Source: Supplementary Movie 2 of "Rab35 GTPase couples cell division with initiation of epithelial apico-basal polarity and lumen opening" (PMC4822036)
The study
The authors grow single canine kidney epithelial cells (MDCK) in Matrigel, where they divide and develop into hollow cysts, and test what the small GTPase Rab35 does in apico-basal polarity and lumen formation, by depleting or mislocalising it.

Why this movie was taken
It is the Rab35-depleted counterpart of a control movie (Movie 1). Cells stably expressing a Rab35 shRNA were transiently transfected with GFP-tagged wild-type Podocalyxin (PODXL), a transmembrane protein used as a classical apical marker, and filmed live in Matrigel around the first division of the cyst-founding cell. One panel, a single channel in grey: bright signal is GFP-PODXL; there is no membrane or DNA marker. Wide-field microscopy, 100x objective, deconvolved. One image every 5 min; the printed clock (hour:min) runs from 00:00 to 02:30. The matching figure counts time from mitotic entry; the movie caption does not repeat this. Scale bar 5 µm.

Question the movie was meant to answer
Where is GFP-PODXL in the cell over time, before, during and after the first division, when Rab35 is depleted?

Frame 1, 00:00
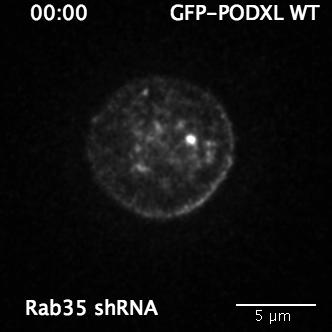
A single MDCK cell, the founder of a future cyst, carries GFP-PODXL both on its plasma membrane and in internal compartments. PODXL is a sialomucin whose negatively charged extracellular domain is thought to help keep apposed apical membranes apart. In normal MDCK cysts, other work shows that PODXL starts on the matrix-facing surface, is internalised, and travels in Rab11- and Rab8-associated vesicles to the first contact between daughter cells. It arrives near the cytokinetic midbody, where the lumen opens. Rab35 is known to act in endocytic recycling and at the cytokinetic bridge, so it could link division to this delivery. Depleting it tests whether PODXL still leaves the periphery and reaches the new interface.

At present the cell is round, about 9 µm across, with no furrow or partner cell. PODXL lines most of its outline, more strongly along one arc, so the surface pool is uneven but there is no cell–cell interface to receive it. Scattered internal puncta are probably endosomal or biosynthetic carriers; the one very bright spot could be a large endosome, a lysosome or an aggregate. Rounding and the lack of a clear nuclear void fit early mitosis, but without a DNA marker the stage is inferred.

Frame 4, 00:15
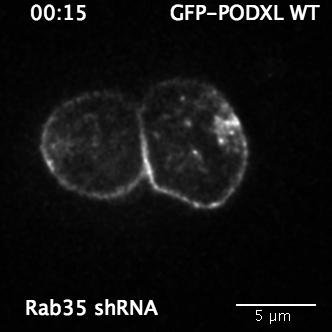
The founder cell has gone through anaphase and cytokinesis, which confirms the mitotic stage inferred earlier. It stayed round at 00:05, was elongating at 00:10, and by 00:15 the furrow had separated two daughters in this plane. The abscission state of any bridge cannot be judged.

PODXL now lines the interface as well as the outer surfaces. This need not mean apical delivery: the ingrowing furrow carries surface PODXL inward, and two apposed membranes add their signals. The line is continuous and strongest toward one edge, on the side where the founder's surface was already richest, without a focal spot or open lumen.

PODXL compartments, dispersed during mitosis, have gathered in one daughter beneath the cortex opposite the interface. They are probably recycling endosomes or Golgi collecting around the centrosome at the old spindle pole, as commonly happens in telophase. The other daughter shows only a faint counterpart, through unequal inheritance or focal plane. Whether this pool moves to the interface is the test of Rab35 loss.

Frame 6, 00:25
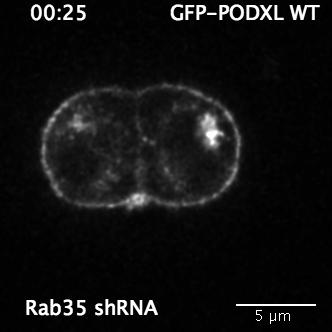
The daughters are pressing together into an adhesive pair, and PODXL is leaving their shared membrane instead of building up there. The contact has lengthened from roughly 4.5 to 6 µm as the cleft flattens. Its PODXL line was already weaker at 00:20 and is now faint, apart from two tiny puncta near the middle. This supports the furrow-carried origin suggested earlier. PODXL may be pushed aside as adhesion forms, or endocytosed, though a tilted interface would also look dimmer.

Meanwhile PODXL has concentrated at one outer margin of the contact, first as a wedge and now as a knobbly patch facing the matrix. Displaced or folded surface membrane could explain this; an off-centre bridge is possible. It is not a lumen enclosed between the cells.

Internal PODXL compartments have compacted in both daughters, so both inherited the pool, though unequally. They sit slightly inward from the cortex but still opposite the interface, probably pericentrosomal, with no clear delivery to the contact yet.

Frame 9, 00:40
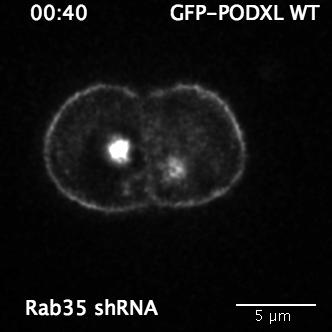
The internal PODXL pools are repositioning toward the new contact, so compartment movement in this direction still occurs despite Rab35 depletion. In one daughter, the pool advances stepwise about 3 µm in 15 min, slowing as it comes within 2 µm of the interface and condensing into one intense body. In its sister, a bright body appears similarly close at 00:30 while the old distal pool blurs and disappears, then stays put and dims. That could be rapid transport or a second compartment entering focus. Centrosomes probably swing from the old spindle poles toward the contact, carrying recycling endosomes or Golgi along microtubules, but neither is marked.

Approach is not yet delivery: the contact has almost no PODXL, and no lumen has opened, while the matrix-facing membrane remains lined. Docking or fusion could be failing, or simply not have begun. The knobbly marginal patch dispersed by 00:30, which fits a transient membrane fold better than a stable apical site.

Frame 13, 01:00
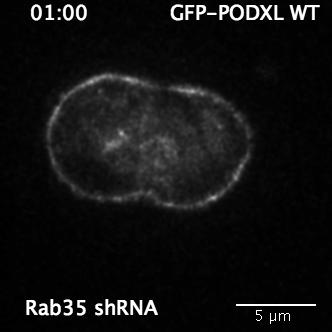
The PODXL compartments are holding short of the contact and losing their compact form, without cargo building up at the interface. In the daughter with the brighter pool, the body stays about 1.5 µm from the contact, loosens into lobes by 00:50, then dims sharply by 00:55 and is only a faint streak now. Its sister's pool alternates between haze and small puncta, and is now diffuse. The pools may be fragmenting into carriers too small to resolve, but the pair also tilts between 00:55 and 01:00, so some material may have left focus.

The contact shows a faint, continuous PODXL line around 00:50, never as strong as the outer membrane, and no focal site or lumen follows. Waiting here is not yet a defect: in the control movie, with mCherry-Rab35 and the same division time, the pools also sit about 2 µm from an almost PODXL-free contact. What differs is the periphery, where the control shows only faint PODXL while this pair's matrix-facing membrane stays lined. That line is somewhat weaker than just after division and has not grown since 00:40 overall, so there is no sign yet of cargo returning to it.

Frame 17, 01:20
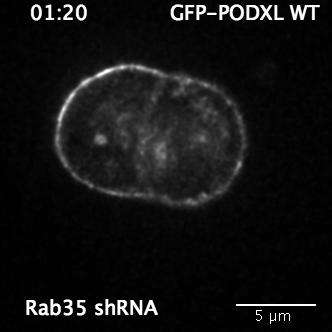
The two daughters now hold their PODXL compartments differently, but neither is building an apical site. In one, the bright body reappears at 01:05 about 1.3 µm from the contact, so its dimming at 01:00 was at least partly loss of focus, not the fragmentation I suggested. It fades again by 01:10. By 01:15 a rounder body lies nearly 3 µm from the contact, and it stays there. It could be the same compartment retreating, or a different endosome or lysosome. The sister keeps a hazy pool within about 1 µm of the contact from 01:05 to 01:20, so closeness alone does not produce delivery.

The contact carries only a thin, broken PODXL line, clearest at 01:10, with no focus or lumen. Meanwhile PODXL on the first daughter's matrix-facing membrane has become stronger and more continuous. Recycling back to that surface is plausible, though focus may contribute. The clefts have flattened and the pair has shortened from about 13 to 12 µm, so adhesion and compaction proceed without visible apical PODXL build-up.

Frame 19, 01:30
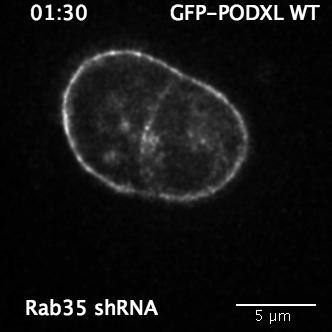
The sister's PODXL pool makes its closest approach to the contact so far, but does not yet establish an apical site. Its haze gives way at 01:25 to an intense body about 1 µm from the interface, with a smaller spot at or beside the contact. By 01:30 the body has broken into a loose cluster touching a clearer PODXL line, which is beaded with a few small puncta. In the control movie, faint PODXL also first appears at the contact around 01:20–01:30, so this looks like the normal moment of arrival. Carriers may be clustering around the centrosome and then dispersing, perhaps with a little cargo fusing, although the pair also turned, and a compartment crossing focus could give the same sequence.

Any delivery is minor: the contact remains dimmer than the matrix-facing membrane, and no lumen separates the cells. The first daughter's outer membrane keeps the stronger PODXL line it gained earlier, and the sister's now strengthens too, by about half in the last 5 min, as its bright body disappears. This order fits cargo returning to the periphery in each cell, though tilt may add to it.

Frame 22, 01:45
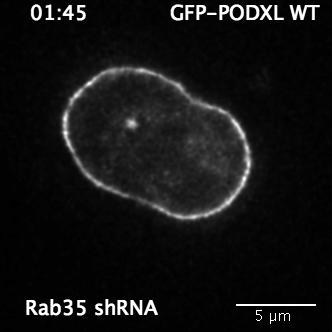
PODXL is building up on the matrix-facing membrane just as the contact loses what it appeared to gain. The sister's outer line doubles between 01:25 and 01:35 and keeps rising to 01:45, while the first daughter's stays strong, so both cells are now evenly and brightly lined. At the contact, the line and the sister's cluster are almost gone by 01:35, apart from one small punctum near its base, and no clear line returns through 01:45.

The control movie diverges here: from 01:35 it keeps a bright PODXL patch on its contact, which grows as the internal pools shrink. In the Rab35-depleted pair, carriers that came close were apparently not retained, and recycling to the periphery is a reasonable reading. It is not proven. Refocusing or tilt probably explains part of the simultaneous fading, although the pair's cross-section hardly changes, and the outer membrane gains more than the interior loses in this plane, so newly made or out-of-plane PODXL probably adds to it.

The sister holds only diffuse PODXL haze, while the first daughter shows one compact body at 01:45, about 2.5 µm from the presumed contact, perhaps its earlier distal compartment back in focus.

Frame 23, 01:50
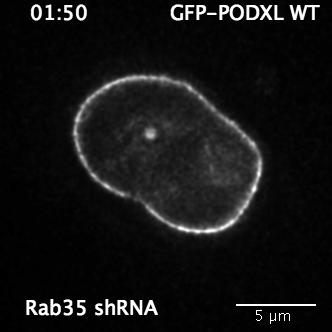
The pair still has no apical site. No PODXL line, focal patch or lumen marks the presumed contact, while the matrix-facing membrane remains almost continuously lined. The first daughter's compact body persists, now rounder and about 2 µm from the contact. The whole pair has drifted, and the body moved only about 0.5 µm relative to its cell, too little to count as directed transport. It could equally be a large endosome or lysosome that is not bound for the interface.

The sister keeps its diffuse pool, with two faint, short streaks on the side facing the contact. They lie roughly 1–2 µm inside that cell and are not aligned with the contact, so they are more likely endosomal or Golgi elements than membrane delivery.

The cleft that was sharp at 01:45 has flattened while the opposite one has deepened, and PODXL dims at its notch. This exchange suggests the pair is rolling or changing shape rather than steadily strengthening its adhesion.

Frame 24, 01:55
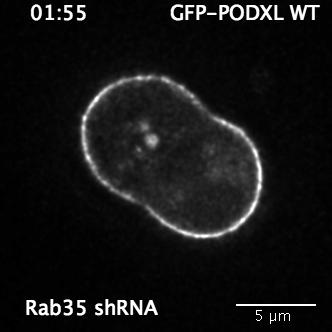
The first daughter's PODXL compartments now form a small cluster, but it is not being delivered to the contact. The persistent bright body has two dimmer companions about 1 µm away, both farther from the presumed contact than the body itself, which remains about 2 µm short. They could be endosomes gathering near the centrosome, pieces budding from the larger compartment, or neighbours entering focus. One 5-min step cannot separate these, but the arrangement does not look like carriers moving ahead toward an apical site.

In the sister, the two streaks seen at 01:50 have given way to a faint punctum and haze, still inside the cytoplasm, so those streaks were not building up as membrane cargo. The contact still lacks a PODXL line or lumen, while the matrix-facing membrane stays lined. The recently flattened cleft has indented again, with both clefts now visible, further supporting rolling or shape change rather than progressive compaction.

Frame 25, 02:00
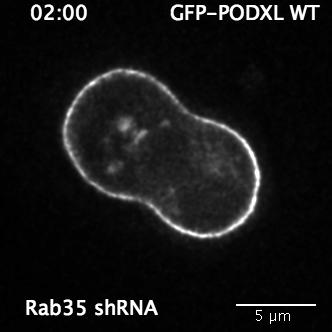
The first daughter's PODXL compartments are now dispersed, and one may be nearing the contact, but no apical site has formed. Where one bright body dominated at 01:55, there are now a looser round body, a rod about 1 µm long, a spot deeper in the cell and a small punctum about 1 µm from the presumed contact, near one cleft. The large compartment could have split into tubules and carriers, as recycling endosomes can, or the cell may have rotated to expose other members of the cluster. With several bodies changing in one 5-min step, none can be traced as a moving carrier.

Both clefts have deepened together: the neck has narrowed from about 7 to 6 µm and the pair has lengthened by about 1 µm. The daughters may be rounding apart, or their long axis may have turned into the plane. The sister retains diffuse PODXL haze, the contact has no PODXL line or lumen, and the matrix-facing membrane remains lined.

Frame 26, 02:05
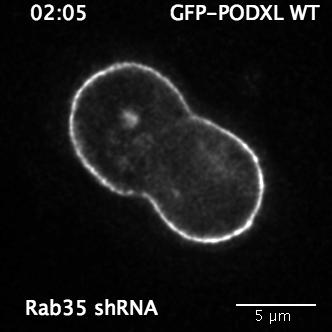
The first daughter's PODXL carriers have not reached the contact; most of the dispersed set seen at 02:00 has faded, leaving one compact body. That body kept its place relative to its own cell as the cell shifted, so it is parked rather than travelling. The deeper spot dims nearly in place, the rod gives way to a faint, ring-like haze, and the punctum near the cleft disappears without a PODXL line or patch appearing beside it. Fusion followed by dilution in the membrane cannot be excluded, but the simultaneous fading fits loss of focus better, which weakens the splitting I suggested at 02:00.

The sister keeps its haze and one faint punctum near the opposite cleft. The clefts are now sharper and the neck slightly narrower, and the PODXL outline is interrupted at one notch, where the membranes probably fold inward. No PODXL extends from there along the contact, so polarity remains peripheral, without a lumen.

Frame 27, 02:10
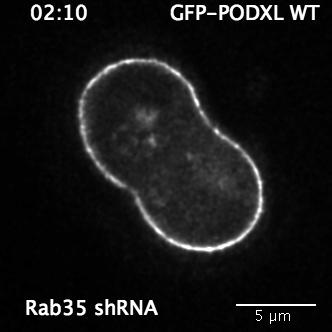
The Rab35-depleted pair is turning without building an apical site. The line joining its clefts has rotated by roughly 15–20°, and the clefts have become shallower, with the neck back to a little over 6 µm. This reversal fits rolling or elastic shape change, and argues against the daughters rounding apart.

In the first daughter, the compact PODXL body has loosened and dimmed but still lies about 3 µm from the presumed contact, so it has not advanced. A punctum has appeared where the ring-like haze was, under 2 µm from the contact; it is probably part of that endosomal cluster condensing or entering focus rather than a carrier released from the body. Another faint punctum lies about 0.5 µm inside the sister, close enough to be an arriving carrier, but one frame gives it no direction.

PODXL shows no line or lumen at the contact. The previously broken notch is now nearly continuous, suggesting a fold leaving the plane, and PODXL remains peripheral.

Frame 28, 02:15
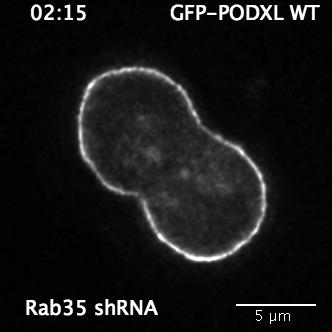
The Rab35-depleted pair still makes no PODXL-rich apical site, and the one candidate for an arriving carrier did not deliver. The sister's punctum, about 0.5 µm from the presumed contact at 02:10, is slightly larger and about 1 µm inside that cell. If it is the same endosome, it has not advanced, although the contact is inferred only from the clefts and may itself have shifted. The sister's other PODXL remains as haze and a short, faint streak, probably endosomes or Golgi elements.

In the first daughter, the compact body has almost faded, and the punctum nearer the contact has blurred into a diffuse patch that moved largely with the cell. Nothing brightens at the contact to account for this loss, so dispersal or loss of focus is likelier than fusion there.

The cleft axis has moved back by only a few degrees, so most of the turn seen at 02:10 is kept and the pair may really be rotating. The neck has narrowed to about 6 µm and one notch is sharp again, with PODXL dim at its fold. PODXL remains on the matrix-facing membrane.

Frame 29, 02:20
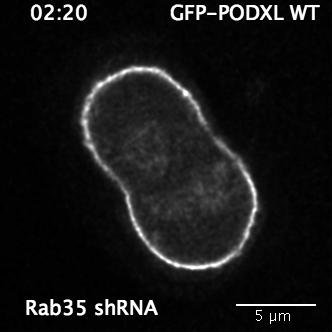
The Rab35-depleted pair has lost its last discrete PODXL carriers from view, with no gain at the contact. The sister's punctum, followed since 02:10, is gone, and the patch in the first daughter has thinned to faint haze. A single fusion could spread along the membrane unseen within 5 min, but no PODXL spot or line appears, so loss of focus or dispersal into unresolved vesicles is at least as likely. The sister's haze now forms a broad band roughly parallel to the presumed contact but 2–3 µm inside the cell. It probably consists of endosomes or Golgi elements rather than docked cargo, and a PODXL-poor strip separates it from the first daughter's haze.

The neck has widened slightly, to about 6.5 µm, and the cleft axis has turned by another 10° or so in the same direction as at 02:10, so the pair appears to be turning in steps. PODXL looks broader and dimmer beside one notch, probably because membrane tilts there, while the rest of the matrix-facing surface remains strongly lined.

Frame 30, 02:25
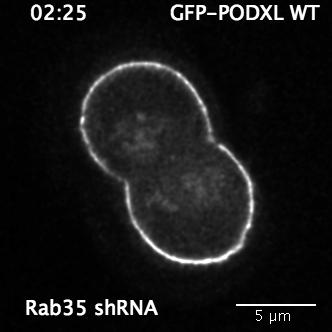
The Rab35-depleted daughters again hold PODXL compartments on the contact-facing side of each cell, but these are not building an apical site. The first daughter's haze has condensed into a lobed patch about 2 µm short of the presumed contact, with a small spot deeper in the cell, and the sister's band has resolved into a soft patch and a short streak at a similar distance. These are probably pericentrosomal endosomes or Golgi elements. Their return within 5 min means much of the loss at 02:20 was probably focus, not dispersal.

One barely visible punctum lies near the middle of the presumed contact. It could be an arriving carrier, but it is close to background and no line or lumen accompanies it.

The daughters have rounded and both clefts are sharp again, with PODXL interrupted at one notch. The neck is about 6 µm, and the cleft axis has turned a further 5–10° in the same direction as before, so the pair's rotation continues. PODXL remains on the matrix-facing membrane.

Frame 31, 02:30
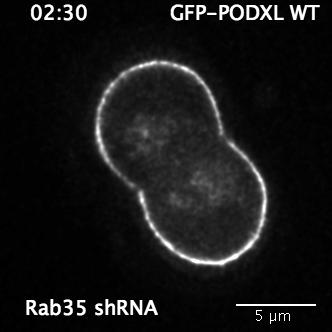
The Rab35-depleted pair ends the movie with PODXL on its matrix-facing membrane, now between two and three times brighter than at 01:00, and no apical site over two hours after the daughters separated. In the control movie, nearly all visible PODXL lies in one patch on the contact by this time. Endosomal or Golgi-like PODXL pools remain on the contact-facing side of both cells here, roughly 1.5–2.5 µm from the presumed contact, with a small brighter spot in the first daughter. The cleft axis has moved back by about 5°, and the pools shift little beyond that and the pair's drift, so they give no evidence of directed transport. The faint mid-contact punctum from 02:25 has not grown into a patch, so it was not a lasting delivery.

Compartments repeatedly come near the contact but PODXL accumulates at the periphery instead. This fits later work describing Rab35 as a tether for PODXL at the new apical site, with PODXL on the basal membrane of Rab35-depleted cysts (PMC7360740). Uncaptured cargo probably recycles outward, but one focal plane shows no vesicle fusion and cannot exclude poor internalisation or newly made PODXL as the source.

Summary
In normal MDCK cysts, other work shows that PODXL is internalised from the matrix-facing surface after the first division and carried to the new contact, where Rab35 anchors it and the lumen opens (PMC7360740). Here the Rab35-depleted founder begins with PODXL on its surface and in scattered compartments (00:00), then elongates and divides (00:10–00:15). The furrow probably carries surface PODXL inward, because the line between the daughters fades by 00:25 as their contact broadens. Internal compartments, probably pericentrosomal endosomes or Golgi, gather opposite the contact and then appear closer to it (00:25–00:40), so movement toward the interface does not obviously require normal Rab35 levels. Meanwhile the outer membrane weakens slightly, to a low at 00:55. The compartments remain mostly 1–3 µm from the contact; the sister's cluster touches a beaded PODXL line at 01:30, but this is almost gone by 01:35. PODXL on the matrix-facing membrane rises instead, first in one daughter (01:05–01:20), then in its sister (01:30–01:45). From 01:50 to 02:30 compartments come and go, partly through focus, while the pair turns. The outer membrane stays bright and no lumen opens.

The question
Before division, PODXL is on the surface and in internal puncta (00:00). During division it also lines the furrow (00:15). Afterwards it stays on the matrix-facing membrane, where it more than doubles between 01:00 and 01:40, and in internal pools, some close to the contact (00:40, 01:30), without stable enrichment there (01:00, 01:50, 02:10, 02:30). In the control movie, the furrow signal also fades by 00:25 and pools also wait 1.5–2 µm from the contact, but peripheral PODXL becomes faint and a lasting contact patch appears at 01:35 and takes up nearly all the visible signal. Depletion therefore leaves the approach largely intact and coincides with no retention at the contact and a return to, or persistence at, the periphery. This is one pair in one plane, with no membrane marker; a small site out of focus could be missed. The control expresses mCherry-Rab35 and is displayed with a darker background. Failed capture cannot be separated from poor internalisation.

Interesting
Each daughter's outer membrane brightens after its own internal pool has dimmed: the first after 01:00, the sister from 01:30 as its bright body disappears. Recycling of uncaptured cargo is the likely reading, and PODXL carrying V496A/Y500A behaves similarly in Movie 3, collecting in internal pools and then lining the outer membrane. However, the in-plane outer gain from 00:55 to 01:40 is about four times the interior loss, so new GFP-PODXL or material from other planes must contribute. Confidence is moderate for the rise and low to moderate for recycling. Photoconvertible PODXL with surface labelling, measured in whole volumes, would separate old from new protein.

The new contact loses its furrow-derived PODXL within about 10 min (00:15–00:25), as in the control, so this clearance is probably not a Rab35 effect. Adhesion may exclude this sialomucin, or endocytosis may remove it. Confidence in the loss is moderate, in the cause low. E-cadherin imaging with acute endocytosis inhibition or calcium removal could test this.

The cleft axis turns by a net 45–50° between 01:00 and 02:30, mostly in one direction with small back-swings, and the clefts deepen after 01:50. The pair may rotate as a unit while persistent surface PODXL weakens adhesion. Confidence is moderate for turning and low for adhesion. Three-dimensional tracking with a membrane marker, with and without PODXL depletion, would test both.

